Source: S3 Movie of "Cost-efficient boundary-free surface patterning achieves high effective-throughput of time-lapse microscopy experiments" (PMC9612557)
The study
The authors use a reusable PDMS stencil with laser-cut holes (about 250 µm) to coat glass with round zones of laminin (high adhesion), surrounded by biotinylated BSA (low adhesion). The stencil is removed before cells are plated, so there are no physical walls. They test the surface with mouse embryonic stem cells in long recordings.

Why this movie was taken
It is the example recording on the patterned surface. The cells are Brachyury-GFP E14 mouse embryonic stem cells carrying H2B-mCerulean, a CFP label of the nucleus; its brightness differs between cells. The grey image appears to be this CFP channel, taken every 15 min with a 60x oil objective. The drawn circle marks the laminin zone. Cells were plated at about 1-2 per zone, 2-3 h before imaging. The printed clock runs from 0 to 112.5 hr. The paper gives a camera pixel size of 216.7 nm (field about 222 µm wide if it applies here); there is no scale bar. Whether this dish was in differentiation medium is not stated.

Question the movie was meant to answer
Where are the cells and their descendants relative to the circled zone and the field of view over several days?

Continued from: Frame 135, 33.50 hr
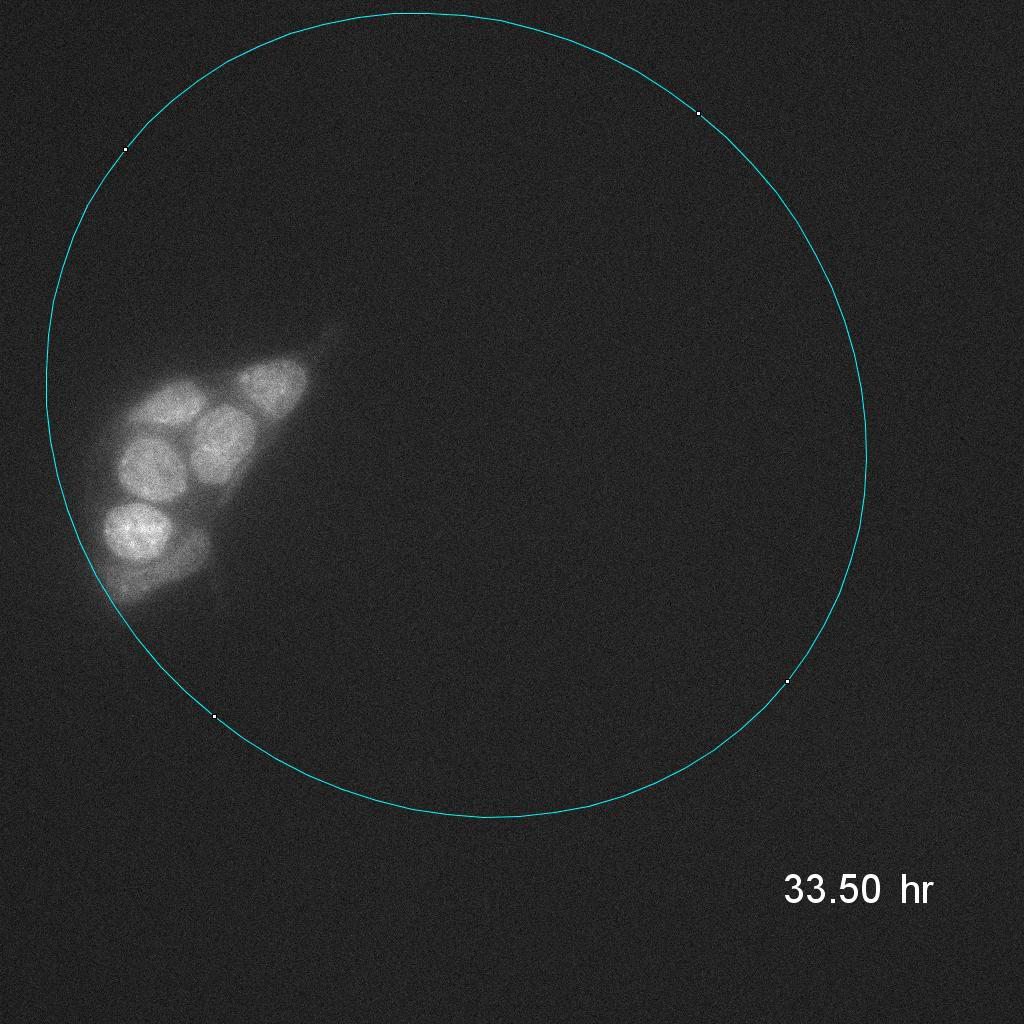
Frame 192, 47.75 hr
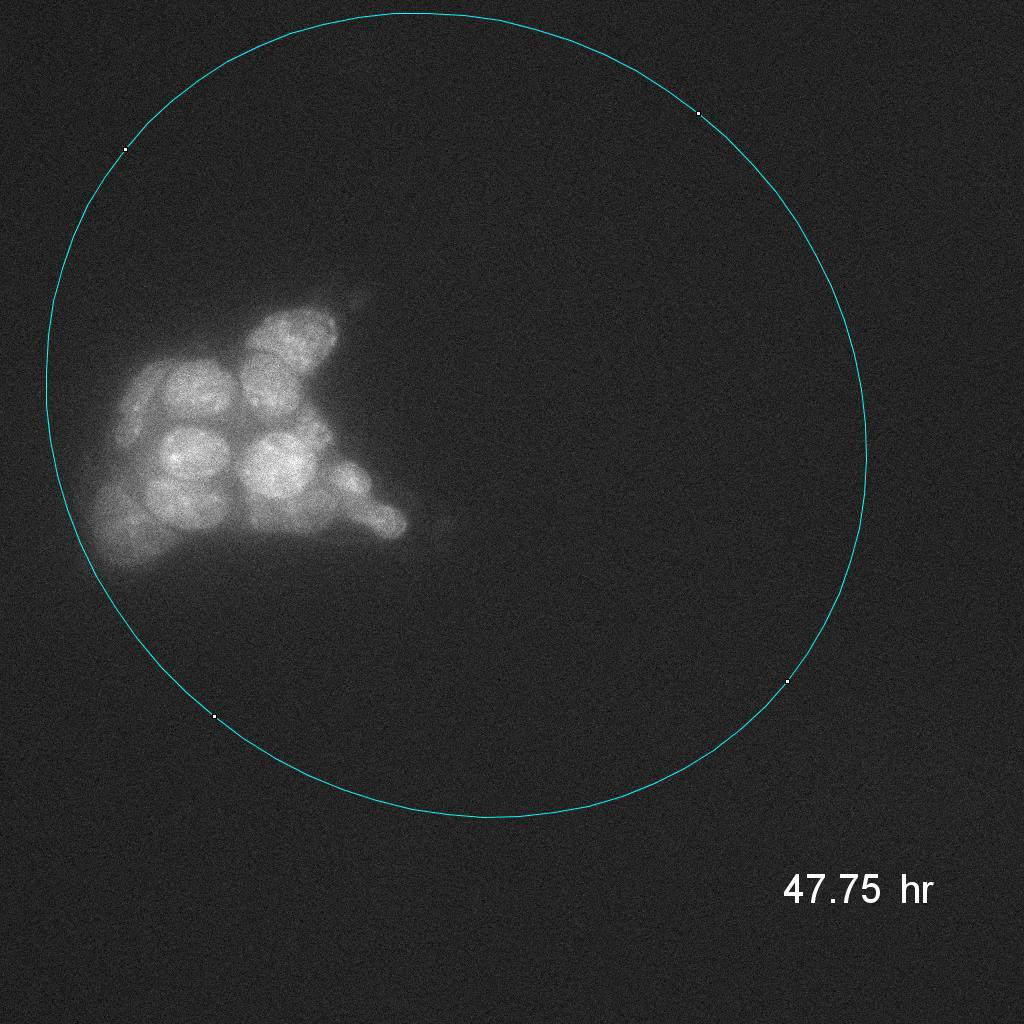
The family has gone through another round of division, and as a cohesive strand it has reached into the empty laminin and pulled back. Cells divide one after another: a bright cell's chromatin separates at 35.25 hr, the dim border cell divides at 38.25-39.25 hr into two dim nuclei, and the brightest cell condenses at 38.75 hr. About eight nuclei are distinguishable by 36.00 hr and roughly twelve by 40.50 hr.

The lead cell follows a thin process, joined to its followers by a stretched neck, until the chain spans about 100 µm (paper's pixel size assumed). It has slipped back only about 6 µm by 40.75 hr. Then its chromosomes condense at 41.00 hr and the tip jumps back about 15 µm in 15 min, and again by 41.25 hr, as the leader leaves focus. Mitotic cells elsewhere weaken their grip on matrix and strengthen adhesion to neighbours [PMC10104879], so entry into mitosis probably released the leader and its E-cadherin contacts drew it in. Small new nuclei at the tip from about 42.50 hr are probably its daughters.

From 43.00 hr a second arm grows inward behind a bright cell. At 47.75 hr the nucleus at its tip has two joined lobes; no condensed chromatin preceded them, so it is probably squeezed, not newly divided. No nucleus clearly crosses the border.

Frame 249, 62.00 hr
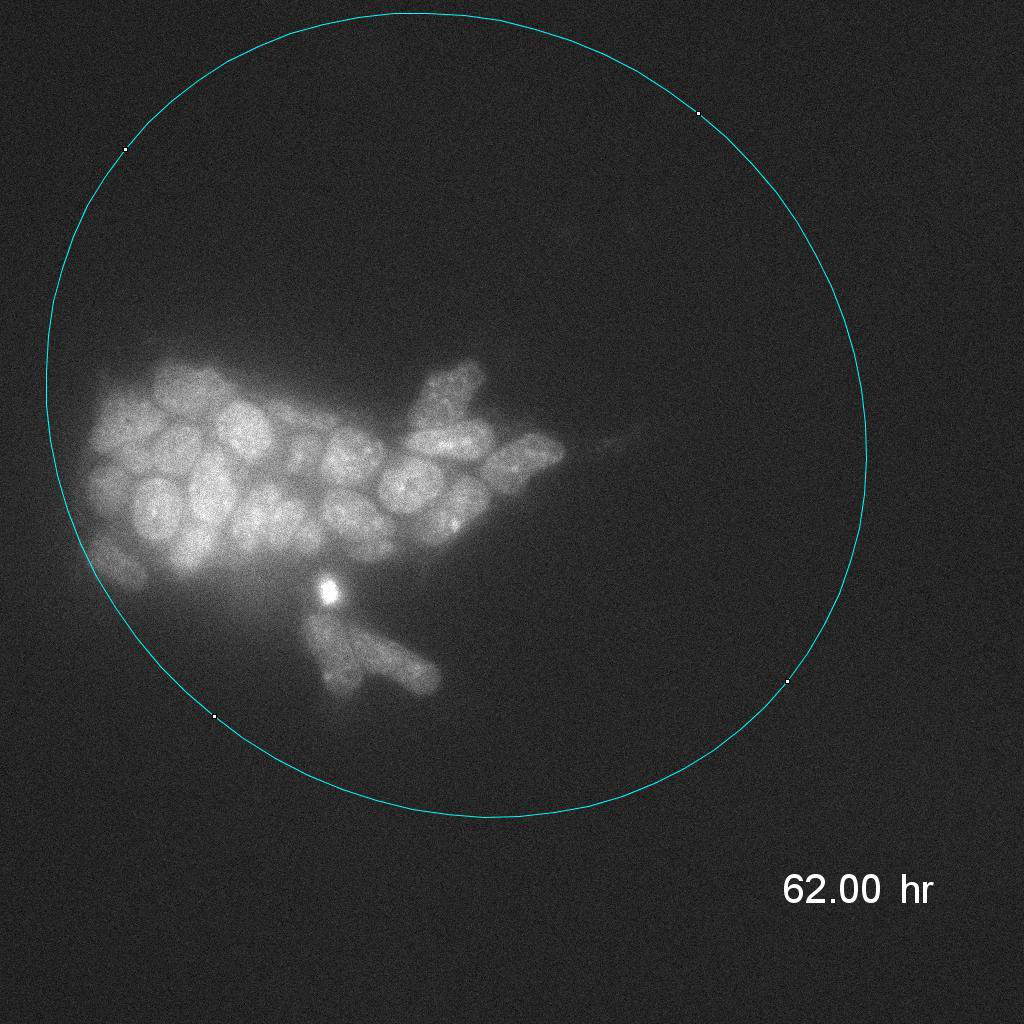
The colony has grown to about 24 nuclei, and this time it keeps much of the laminin it reaches. Cells in mitosis appear again and again inside the group (condensed chromatin at 49.25-50.00, 51.50, 53.50 and 59.00 hr, a prometaphase figure at 59.50 hr). About twelve nuclei were already distinguishable at 40.50 hr, so this doubling took up to about 21 h, longer than the 11-14 h reported for serum-grown cells [PMC6541595]; uneven cycles, losses or hidden, overlapping nuclei could explain that.

The two-lobed nucleus at the arm's tip draws together into one body by 48.25 hr, so it had been squeezed, not divided. The inner front gains roughly 35 µm by 52.50 hr (paper's pixel size assumed), with the leader almost separated, then stalls while cells fill in behind it. Thin processes ahead of the front suggest crawling by integrin grip, with division adding followers.

Another arm runs beside the border at 59.50 hr and retracts by 61.00 hr. An elongated cell leaves the opposite flank from about 59 hr, and two now lie there apart. The compact bright body beside them is a mitotic cell: an intact nucleus at 61.25 hr becomes clumped chromosomes at 61.50 hr and a plate at 61.75-62.00 hr. One nucleus touches the border, but none clearly crosses.

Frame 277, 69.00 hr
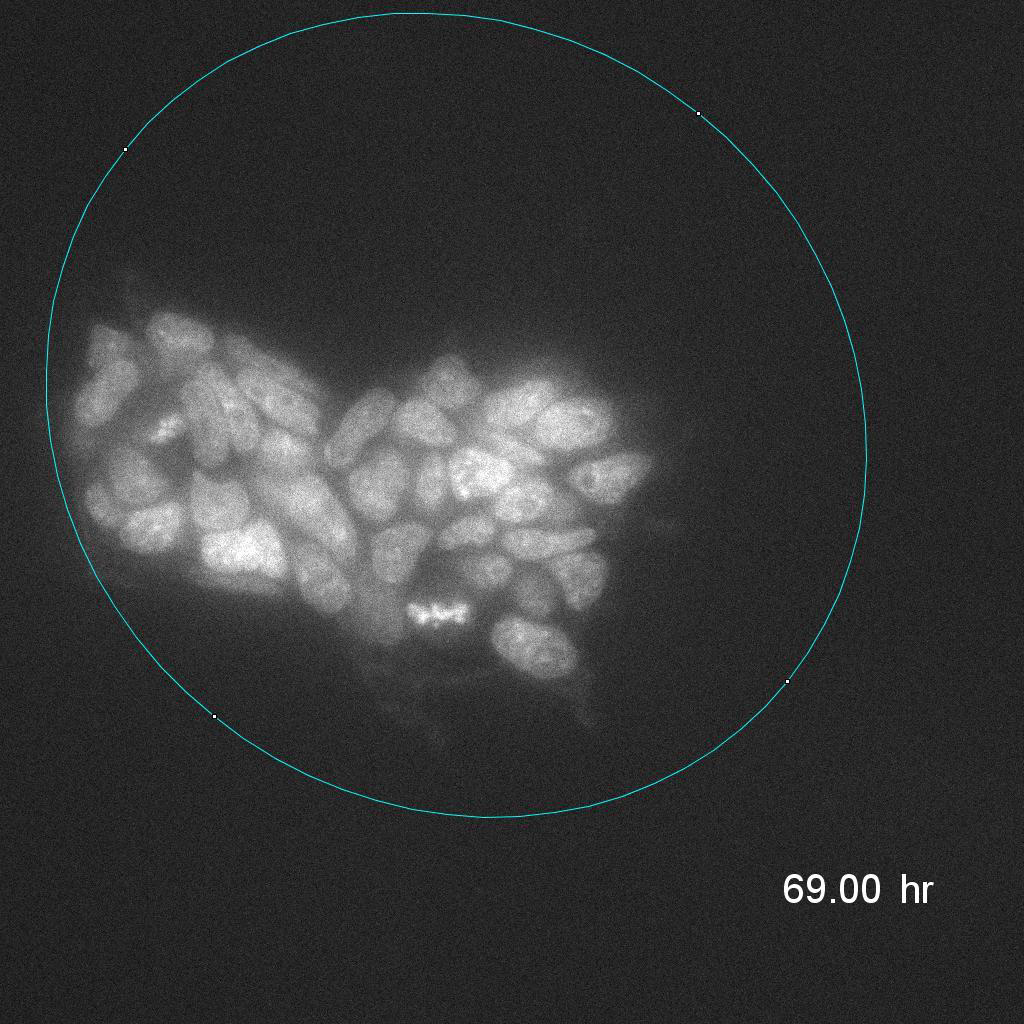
The colony is changing from a narrow strand into a broad fan of cells, as proliferation and crawling fill the laminin together. It grows from about 24 to roughly 35-40 nuclei. The plate beside the flank has divided: a smaller, decondensing nucleus stands in its place by 62.25-62.50 hr. Further mitoses follow at 64.50, 65.00 and 66.25 hr, and at 69.00 hr a sharp edge-on metaphase plate on the inner half's flank and condensed chromatin near the border show two more. The dark space around the plate is probably the rounded mitotic cell.

The separated flank cells are reconnected by 64.25-65.50 hr, as this new nucleus and dim, elongated neighbours bridge the gap; E-cadherin contacts probably hold the merged front together. The inner front advances about 20-25 µm (paper's pixel size assumed). Single cells behind thin processes lead on the opposite flank at 65.50-66.75 hr, and one juts out at 67.75 hr, but it is drawn in by 68.00 hr. A cell at this flank has condensed chromosomes at 68.50 hr; whether it is the same one cannot be told, but mitosis could release a leader. Protrusions are therefore transient while the broad front persists.

No nucleus clearly crosses the border or touches it at 69.00 hr, consistent with weak grip outside, although empty laminin still offers room elsewhere.

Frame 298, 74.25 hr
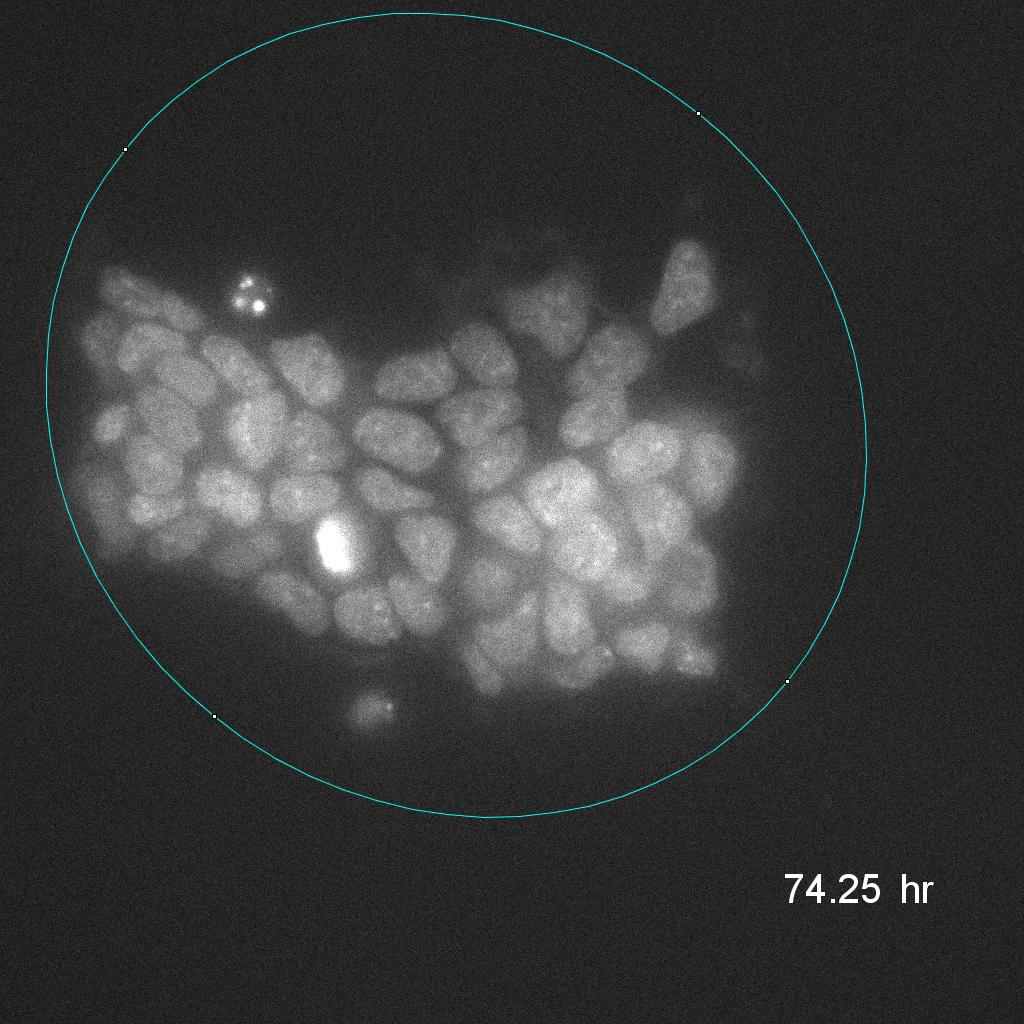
The colony keeps dividing and spreading, and it now seems to loosen into a flatter sheet. It grows from about 35-40 to roughly 50 nuclei, and by 73.50-74.25 hr wider dark gaps separate nuclei in its middle, probably as cells flatten on laminin.

One leader juts ahead of the inner front from 70.00 to 72.50 hr, but by 73.50 hr the tip has fallen back and a broad front follows, about 20 µm beyond its 69.00 hr position (paper's pixel size assumed). A thin process reaches from the flank into open laminin at 72.50 hr; elongated nuclei follow by 73.50 hr and one nearly separates by 74.25 hr, consistent with integrin-based crawling.

Condensed chromatin at 69.75-70.00 and 71.50 hr shows continued mitosis. A very bright compact bar persists from 73.25 hr to the end of the interval. Its plate-like shape, and the bright but intact nucleus at about that place at 72.75 hr, favour a cell held in metaphase over pyknosis. Beaded bodies at the border at 70.50-70.75 hr, off the flank at 73.25 hr and beside the colony at 74.25 hr look like apoptotic fragments, perhaps drifting. No intact nucleus clearly crosses the border.

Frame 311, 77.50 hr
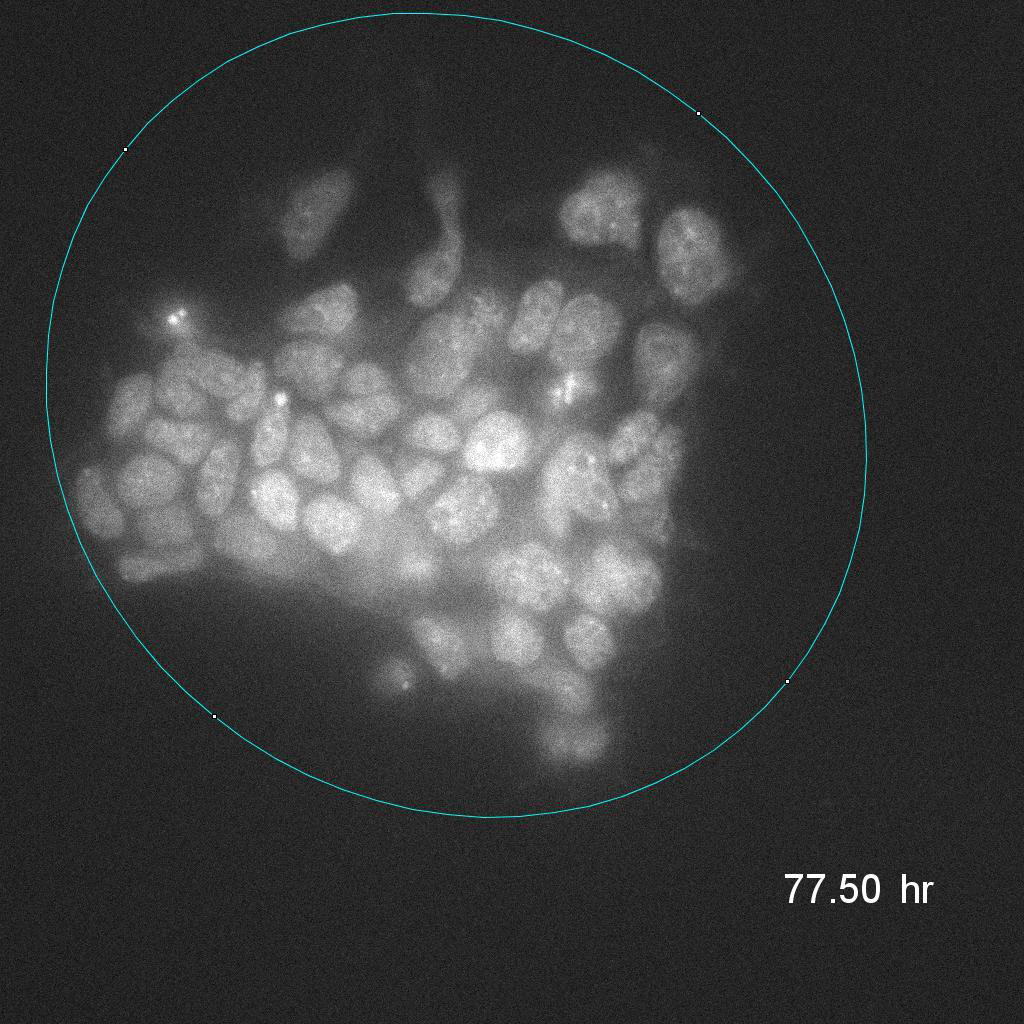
The colony is dividing, losing some cells, and sending its flank into open laminin as separate crawlers. The bright metaphase bar separates into two chromatin plates at 74.75 hr, and two larger, decondensing nuclei lie there by 75.25 hr. It had stayed compact for more than an hour, while the founders passed from condensed chromosomes to separation within about 0.5-1 h. Another metaphase plate appears mid-colony at 75.25 hr and separates by 75.50 hr, with further condensed figures at 76.00-76.25 hr. A small bright body near that plate is probably a dying cell, perhaps the source of the second bead cluster lying just outside the colony from about 75.75 hr, as apoptotic chromatin fragments and is shed.

Flank nuclei advance roughly 20 µm (paper's pixel size assumed), and by 77.50 hr several stand apart. One is drawn into a narrow tail behind a faint process, consistent with integrin traction on a soft nucleus. Weaker E-cadherin contacts could let leaders separate, perhaps with differentiation, but neither is visible. The inner front meanwhile falls back about 5 µm, so even that broad front is slightly reversible. A smaller arm approaches the border on the opposite flank, yet no intact nucleus clearly crosses.

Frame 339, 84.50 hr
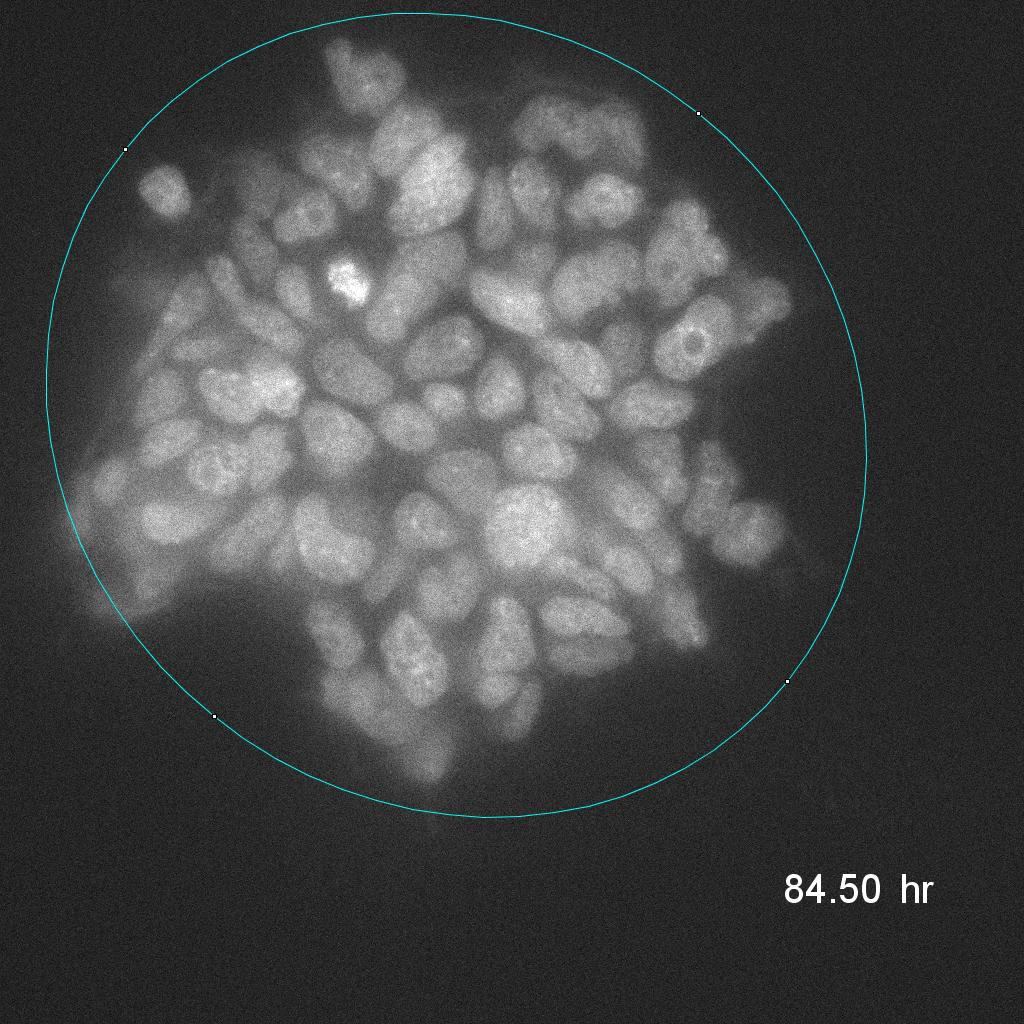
The colony has turned from a fan into a broad sheet over most of the laminin, through division plus repeated crawling out and rejoining. It grows from about 60 to roughly 85 nuclei, a pace close to a 14 h doubling. A metaphase plate at 78.75 hr, another whose halves separate at about 82.00 hr, and bright, condensed chromatin at 84.50 hr show cells in mitosis.

The separated flank cells are back in a compact mass by 78.75 hr, so their loosening did not mean lasting loss of adhesion. Single elongated cells stand ahead of the inner front from 78.50 to 80.75 hr, and the sheet catches up by about 82.25 hr. The inner front ends about 15 µm and the flank about 25 µm further out (paper's pixel size assumed). Integrin-based crawling probably leads, with E-cadherin keeping followers attached. A gap inside the colony at 79.75 hr closes by 81.00 hr.

At the founders' edge, dim nuclei overlap the border from about 81 hr, and the tip of one elongated nucleus reaches across it at 82.50-83.50 hr. This is the first slight crossing, by only a few micrometres. Neighbours may be holding these cells there, perhaps above the glass, and a notch of laminin nearby stays empty.

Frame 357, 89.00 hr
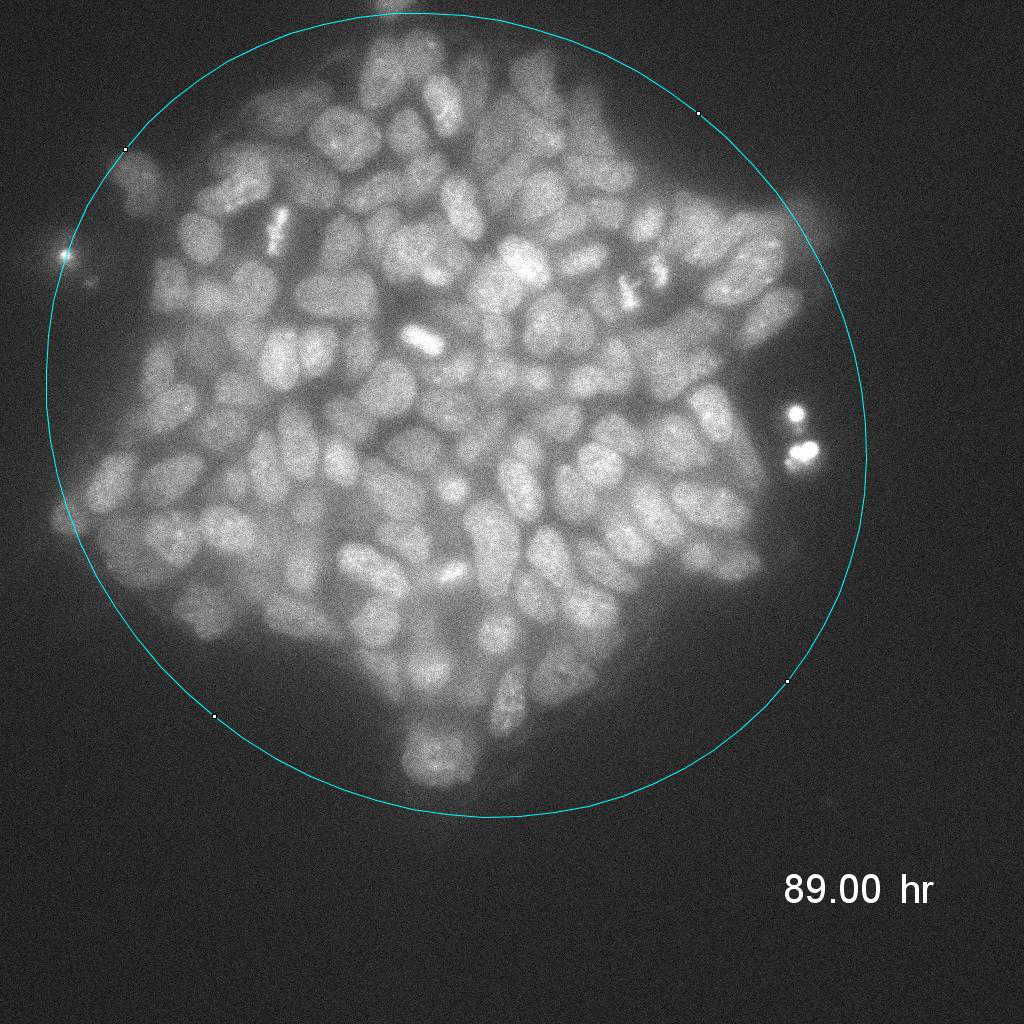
The sheet is proliferating fast enough to pack the laminin, and growth now carries it over the border. It goes from about 85 to roughly 120 smaller, denser nuclei, which cover about four fifths of the zone. At about 88.25 hr, some eight condensed chromatin figures appear together, against three or four at 86.75 hr; shared ancestry might loosely synchronise cells, as sister embryonic stem cells have correlated cycles [PMC6541595], but chance could too. One figure is a prometaphase rosette that becomes a metaphase plate by 88.50 hr, and separating anaphase plates lie nearby at 88.75-89.00 hr.

The front opposite the founders' notch first falls back about 10-15 µm (paper's pixel size assumed), then advances until a nucleus lies beyond the border, cut by the edge of the field. Another blurred mass overlaps the border on the adjacent flank. Neighbours' adhesion and crowding probably push or support cells over BSA, so the border resists spread rather than blocking it. The notch partly fills.

Round, very bright bodies outside the flank, from 85.75 hr, are probably pyknotic chromatin shed by dying cells.

